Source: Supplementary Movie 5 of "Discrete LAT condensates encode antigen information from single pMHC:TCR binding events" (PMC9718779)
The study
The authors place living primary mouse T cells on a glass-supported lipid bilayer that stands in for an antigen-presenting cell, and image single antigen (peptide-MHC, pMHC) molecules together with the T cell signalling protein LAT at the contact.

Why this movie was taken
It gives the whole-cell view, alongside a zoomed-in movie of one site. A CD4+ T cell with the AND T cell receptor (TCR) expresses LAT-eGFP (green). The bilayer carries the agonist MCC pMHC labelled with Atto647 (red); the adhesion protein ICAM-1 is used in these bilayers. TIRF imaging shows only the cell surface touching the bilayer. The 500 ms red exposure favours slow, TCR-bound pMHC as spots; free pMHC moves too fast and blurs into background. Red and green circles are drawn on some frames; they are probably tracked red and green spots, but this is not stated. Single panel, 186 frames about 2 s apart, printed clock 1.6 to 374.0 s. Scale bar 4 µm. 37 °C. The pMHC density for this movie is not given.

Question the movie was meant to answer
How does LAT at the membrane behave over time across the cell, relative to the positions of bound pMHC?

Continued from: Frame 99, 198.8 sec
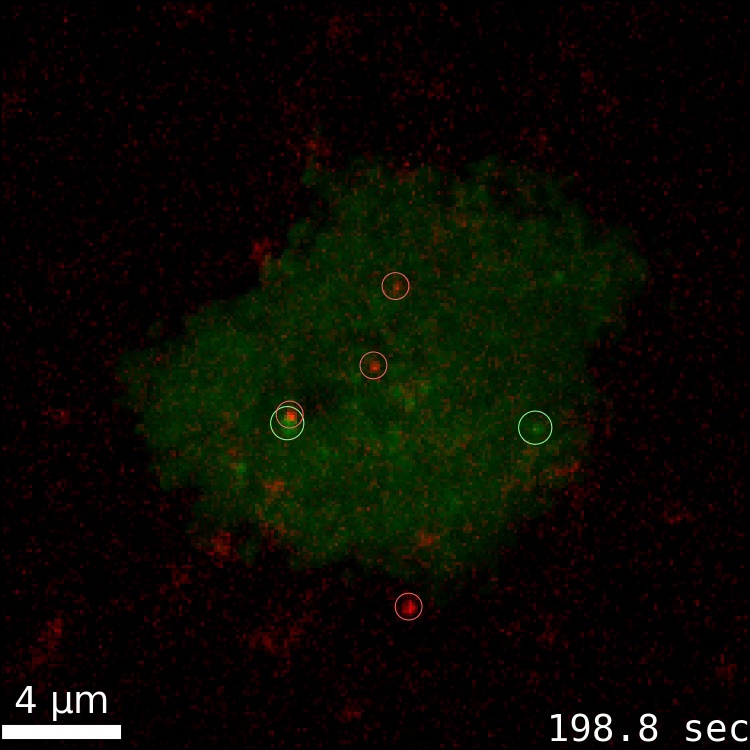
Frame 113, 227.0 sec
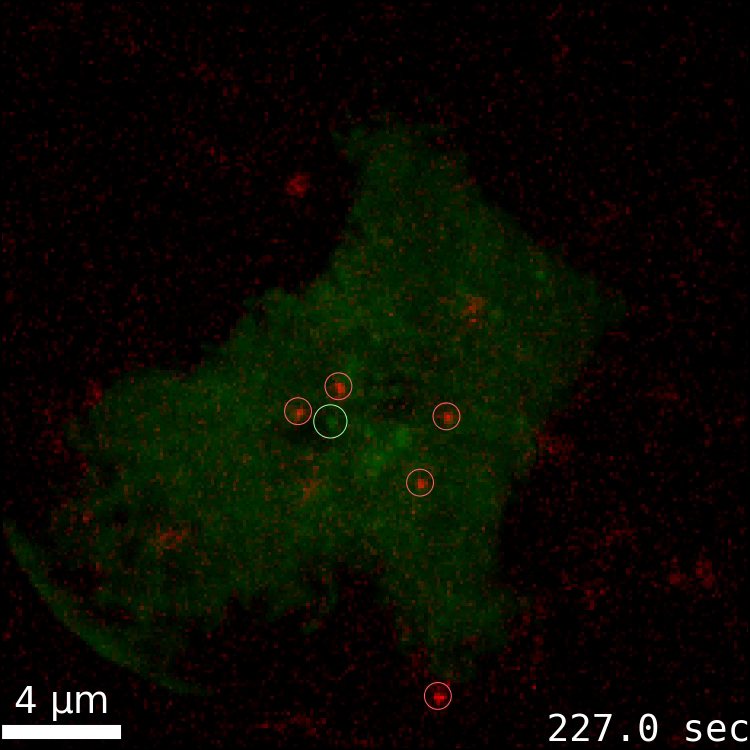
The T cell reshapes from a compact disc into three spreading lobes, and its longest-lived paired LAT assembly ends with antigen still bound. LAT at the left-lobe site fades steadily from about 200 s and is last marked at 225 s, nearly 90 s after it was first marked; by 227 s it has no mark while the pMHC stays as bright as before. This again suggests that the scaffold dissolves before the ligand leaves, and the gradual fade looks like progressive disassembly. A neighbouring pMHC moves over 1 µm toward it, halving their separation, probably through actin flow.

Lone LAT clusters form between and below these two pMHC, the last about 1.2 µm from each; another lasts over 20 s near the upper-right edge. The upper pMHC ends by 217 s, after about 175 s of tracking. A new right-central pMHC, held for 10 s, has no LAT.

By 227 s a smooth, outward-bowed LAT-bearing arc lies beyond the lower-left margin, probably a lamellipodial front touching the bilayer ahead of unattached membrane. The outside pMHC moves about 3 µm just ahead of the lower lobe, so the advancing cell may push it or hold it by membrane below detection.

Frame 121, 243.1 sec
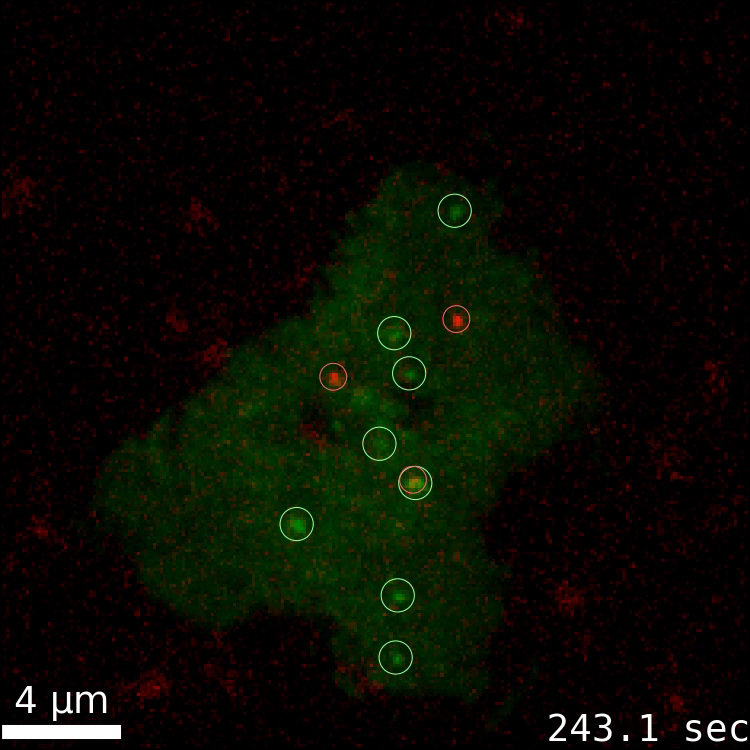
The T cell now builds LAT clusters across the contact, mostly away from detectable antigen. Marked LAT falls to none at 229 s, then rises to eight sites by 243 s; seven have no marked pMHC. The lower-left cluster has lasted at least 10 s almost without moving, and others form in the lower lobe and centre. Their ligands may have left or bleached, but vesicles or a small focus change could also reveal several spots together.

At the lower-central pMHC, LAT follows by 237 s, at least 10 s after the ligand was marked. The left-central pair stays unpartnered to 237 s, confirming that the condensate of nearly 90 s ended before its ligand; the left one is gone by 241 s. At upper right, blurred pMHC signal at 227 s sharpens into a spot by 229 s, probably a ligand captured by a TCR, still without LAT.

The arc moves outward and disappears by 237 s, by lift-off or leaving the field, while the lower-left margin retracts behind it and the lower lobe widens.

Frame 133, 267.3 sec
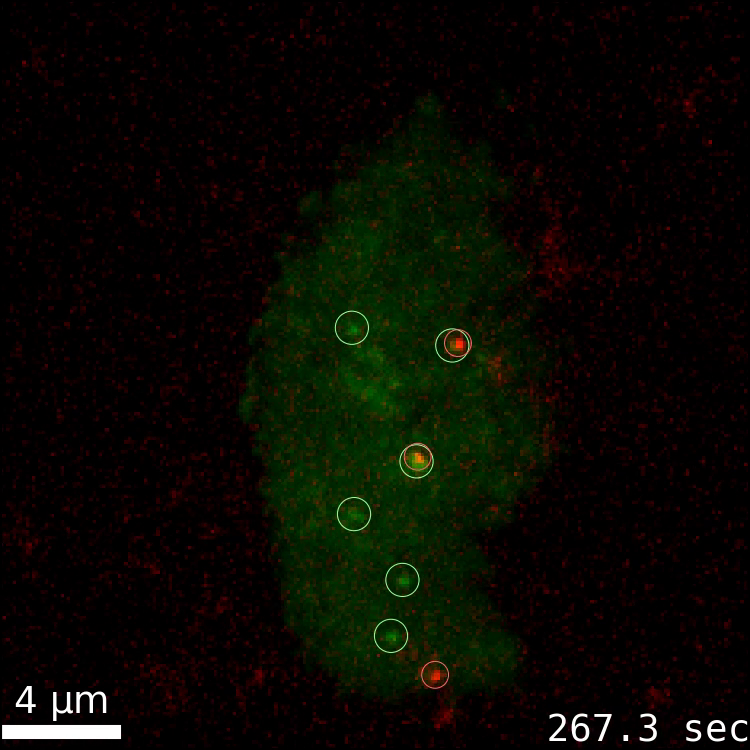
The T cell sustains many LAT clusters away from detectable antigen for about 20 s, which argues against a brief focus change. Marked LAT peaks at ten sites at 259 s and falls to six by 267 s. The lower-lobe pair drifts 0.5–0.8 µm inward and the top cluster moves down before ending, so all are probably carried by actin flow, although vesicles could move too. The lower-left mark jumps 1.4 µm by 259 s while its neighbours barely move, suggesting that the first cluster dissolved and another formed.

Beside antigen, the lower-central site has held LAT for 30 s. The upper-right pMHC gains LAT first at 261 s, about 32 s after it was marked, misses one frame, then keeps it from 265 s as the signal strengthens. The left-central pMHC ends by 261 s, still unpartnered.

The cell withdraws its left lobe about 5 µm and elongates. LAT-bearing strips touch down beyond the upper edge from 255 s, and a continuous contact fills in behind by 267 s, supporting the lamellipodial reading of the earlier arc.

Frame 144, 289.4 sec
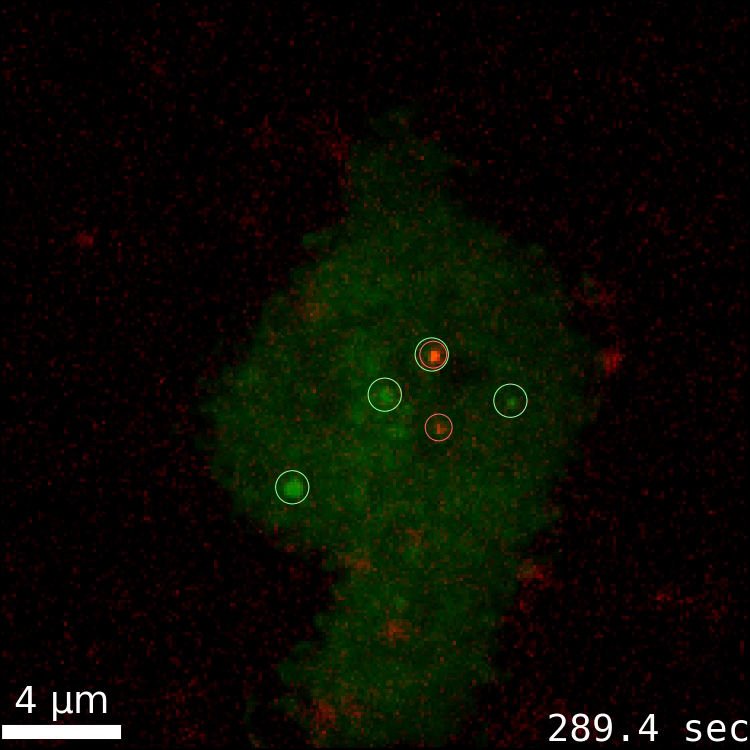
The T cell now spreads both sides and its lower lobe outward while carrying held antigen and several LAT clusters toward the middle, which again fits retrograde actin flow beneath a protruding edge. The upper-right and lower-central pMHC move about 0.9 and 1.2 µm, closing their separation from 4 to 2.5 µm.

The upper-right site keeps LAT throughout, nearly 25 s since it became continuous at 265 s, confirming assembly over 30 s after binding was first marked. The lower-central site keeps its LAT mark until 285 s, about 48 s in all, but LAT there fades from about 279 s and is near background by 287–289 s, while its pMHC remains, somewhat dimmer. This again points to scaffold disassembly before ligand loss.

A new LAT cluster forms near the left edge by 271 s and brightens for 18 s without a tracked pMHC. It stays almost still as the margin spreads past, so it may be anchored or a docked vesicle rather than a flow-coupled condensate. The lower-lobe LAT pair ends by 285 s; the pMHC below it ends by 281 s, never gaining marked LAT here.

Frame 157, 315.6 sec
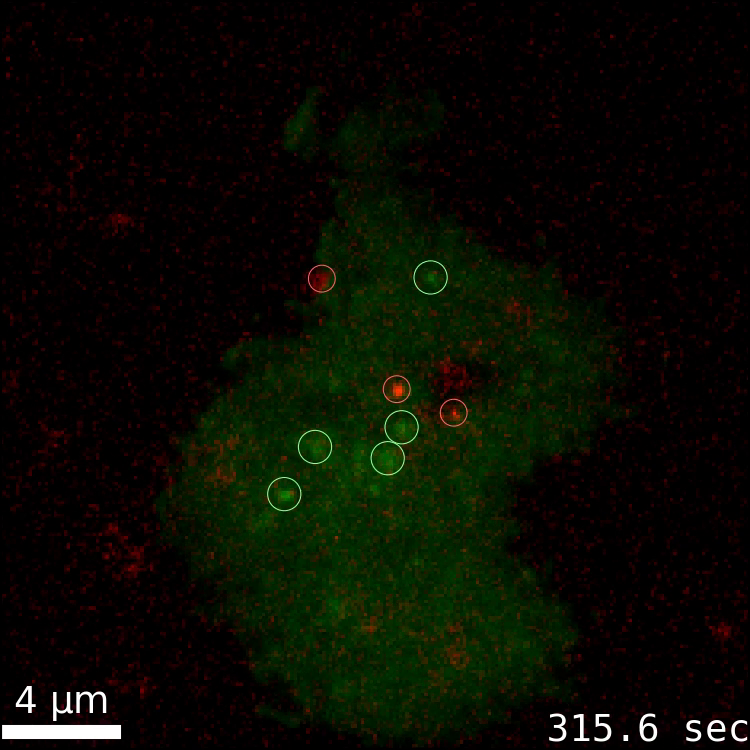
The T cell again loses LAT clusters while keeping their antigen. The upper pMHC has LAT until 293 s, about 28 s after it became continuous; from 295 s the mark is gone, yet the ligand stays bright to 316 s as it moves about 1.6 µm toward the middle. The pMHC nearby also persists without marked LAT, confirming its earlier loss. Scaffold disassembly, probably by dephosphorylation, therefore precedes ligand loss at both.

Lone LAT clusters differ in mobility. One near the upper-right margin moves inward almost 1 µm in 8 s, as actin flow would carry it, whereas the left cluster, now about 45 s old, dims almost in place as the margin spreads beyond it. Two central clusters remain about 1 µm or more from the upper pMHC.

The cell fills its lower-left cleft and widens its lower lobe while notching its right side. The LAT-poor patch beside the pMHC lasts 26 s; blurred pMHC there at times suggests unbound ligand beneath lifted membrane.

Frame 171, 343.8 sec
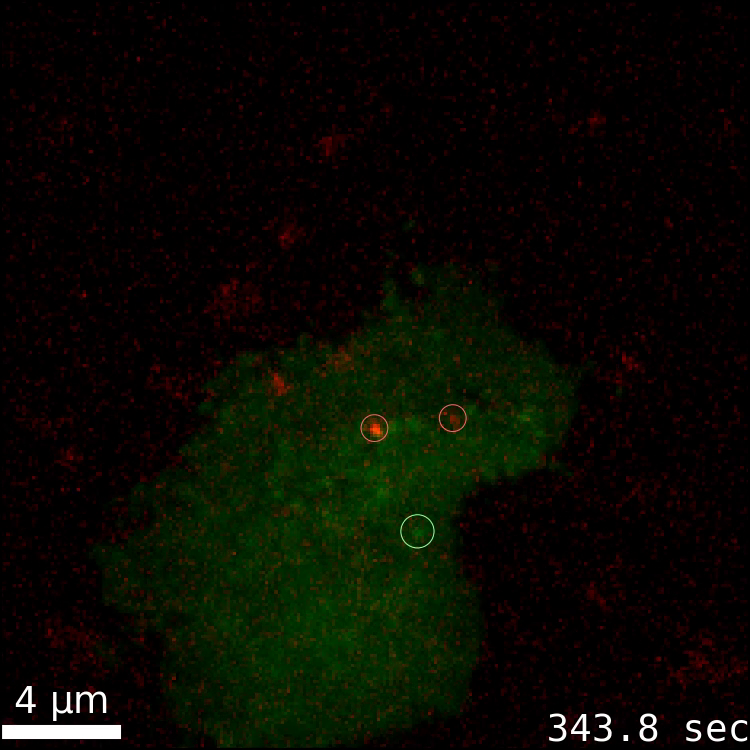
The T cell shifts its contact toward lower left and dissolves most of its marked LAT clusters while keeping both pMHC. Its upper edge withdraws about 3 µm, the strips beyond it vanish, and the lower lobe's right side retracts as the left and lower margins spread, probably by myosin contraction opposite actin-driven protrusion.

Marked LAT falls from six sites at 320 s to one by 340 s. The left cluster ends after about 60 s in place; the upper one moves about 1.5 µm inward ahead of the retreating edge, then disappears. A cluster formed by 320 s beside the right notch lasts 24 s, so assembly continues, and unmarked LAT-rich spots remain near the right margin.

The brighter pMHC, tracked for about 115 s, moves 1.5 µm with the retracting side but has gained no marked LAT since 295 s; nor has its dimming, nearly stationary neighbour since 287 s. Sustained binding is thus not visibly restarting condensation here, unlike at the uppermost site around 130 s, perhaps because phosphatases or receptor modification damp it. The LAT-poor patch narrows and nearly fills, supporting membrane lift-off.

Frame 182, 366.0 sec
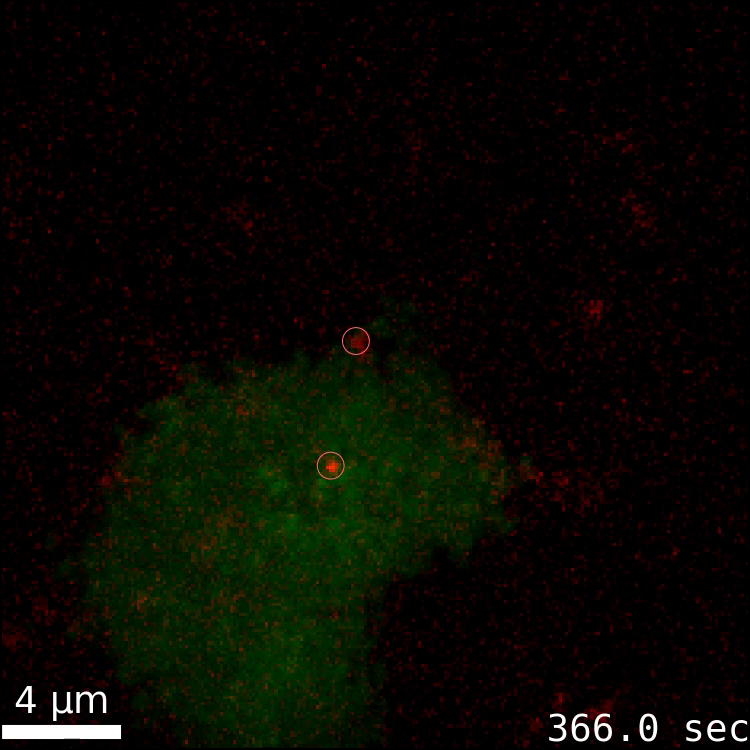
The T cell reassembles LAT near its last long-held antigen while shifting the contact farther toward lower left. A LAT cluster appears by 350 s about 0.65 µm from the bright pMHC, closes to about 0.4 µm as both move, lasts about 10 s and is unmarked by 362 s while the ligand stays bright. The TCR, now tracked for about 137 s, may thus still drive brief, weak assembly more than 50 s after its first cluster ended, although the initial offset also allows an independent cluster passing close by.

The dimmer pMHC ends by 348 s without regaining LAT, through release or bleaching. The cluster beside the notch ends by 352 s, and only unmarked LAT-rich spots remain at 366 s.

The upper and right margins withdraw about 2 µm. At upper left, LAT-bearing strips touch down at 348 s and fill in by 352 s, again like a lamellipodium. The bright pMHC moves 1.9 µm with the shifting contact, mostly after 356 s, probably dragged by actin. The pMHC at the upper edge, marked only at 366 s, is unconfirmed as binding.

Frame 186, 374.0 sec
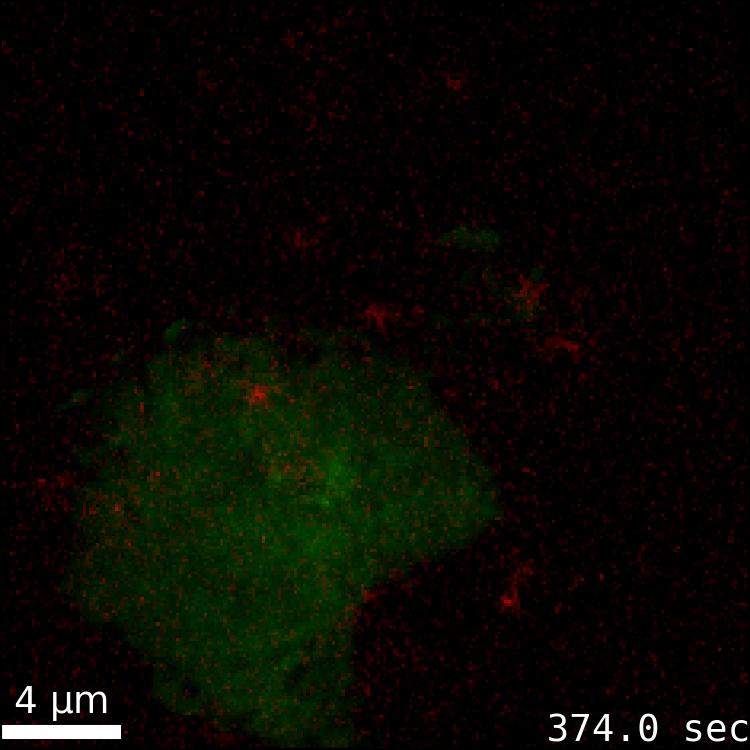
The T cell loses its last tracked antigen, but LAT stays enriched where that antigen sat. The pMHC, tracked for about 141 s, stays bright and nearly still to 370 s, then is gone by 372 s. This abrupt loss fits one complex unbinding or one dye bleaching. A diffuse, unmarked LAT-rich patch gathers just below it by 368 s and remains within about 0.5 µm of its last position at 374 s. The TCR probably drove weak assembly that briefly outlasted visible ligand, although background LAT unevenness is similar in size. No LAT site is marked at the end.

The pMHC first marked at 366 s was probably not bound: it jumps about 1 µm outward in 2 s, beyond the contact, and is unmarked by 370 s.

The upper-left margin advances about 1 µm as the lower lobe's left side withdraws, so the cell is still remodelling. Faint LAT-bearing patches touch down beyond the upper-right edge from 368 s, again like a lamellipodium.

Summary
The T cell reads antigen through TCRs that hold pMHC. From other work, they act through Lck and ZAP-70 to phosphorylate LAT, which adaptors crosslink into condensates. Here most LAT stays dispersed, while local clusters form and dissolve. At 1.6 s, four of seven marked pMHC have LAT beside them. Where both onsets were followed, LAT appeared roughly 8 to 40 s after pMHC, and some pMHC never gained it. In primary human T cells on antibody-coated glass, ZAP-70 lags the TCR by about 17 s and Grb2 lags ZAP-70 by about 12 s [PMC6336795], so delays of this size are plausible. Paired clusters often lasted 20–60 s, and one nearly 90 s (136–225 s). Several ended while antigen stayed (50–62, 140–150, 225–237, 285–297 s). Many other clusters had no detectable pMHC, especially at 243–267 s. Meanwhile the cell keeps reshaping its contact and shifts it several micrometres, probably by actin protrusion and myosin contraction, and held antigen often moves inward, as retrograde flow would carry it. Some pMHC are tracked for over 150 s; the last one disappears by 372 s, and no LAT site is marked at 374.0 s.

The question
The movie answers this largely for position and partly for cause. LAT gathers at discrete, temporary sites. Over the whole movie, 37% of LAT marks lie within 0.5 µm of a marked pMHC, against about 3% expected if they fell at random in the contact, so clusters are strongly biased toward bound antigen and sometimes move with it. Pairing is neither one-to-one nor synchronous: LAT starts late, often ends before its ligand, and is missing at about two thirds of pMHC marks, including most of the ten at 94.2 s. At 168.7 s, four of five marked LAT sites lack a nearby marked pMHC; at 267.3 s, four of six do. One cell cannot show that binding causes each cluster. Bleaching, unlabelled ligand, the detection threshold and unexplained circles leave the unpartnered sites uncertain, and LAT-eGFP does not report phosphorylation.

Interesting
First, the lone clusters may have several origins. One forms at 110 s within about 0.2 µm of where a pMHC held for over 100 s had just vanished, so a bleached or newly released ligand probably triggered it. No other lone cluster has a tracked pMHC within 0.5 µm in the preceding 30 s. They also differ in mobility: some move inward by 1–2 µm (169–199, 308–332 s), while one stays almost fixed for about 60 s (271–332 s). In other T cells, condensates with Nck and WASP grip flowing actin [PMC6624021]; the fixed one may be a docked vesicle or anchored scaffold. I am fairly sure of the positions, less of the causes. Imaging Grb2 with a vesicle marker, and inhibiting actin, would test this.

Second, held antigen can lose LAT and sometimes regain it. The uppermost pMHC carries LAT at 62–106 s, none for over 20 s, then LAT again at 130–153 s, and none in its last 60 s. The bright late pMHC stays without marked LAT from 295 s until a brief, offset cluster near 350 s. The site may be locally refractory for a variable time. I am fairly sure of the loss and regain, unsure of refractoriness. Phosphatase inhibition and a ZAP-70 activity reporter would help.

Third, LAT-bearing strips touch down beyond the margin before contact fills in behind them (255–267, 348–352 s). Lamellipodia may land at their tips first. I am moderately sure; interference reflection or lattice light-sheet imaging, plus Arp2/3 inhibition, would test it.

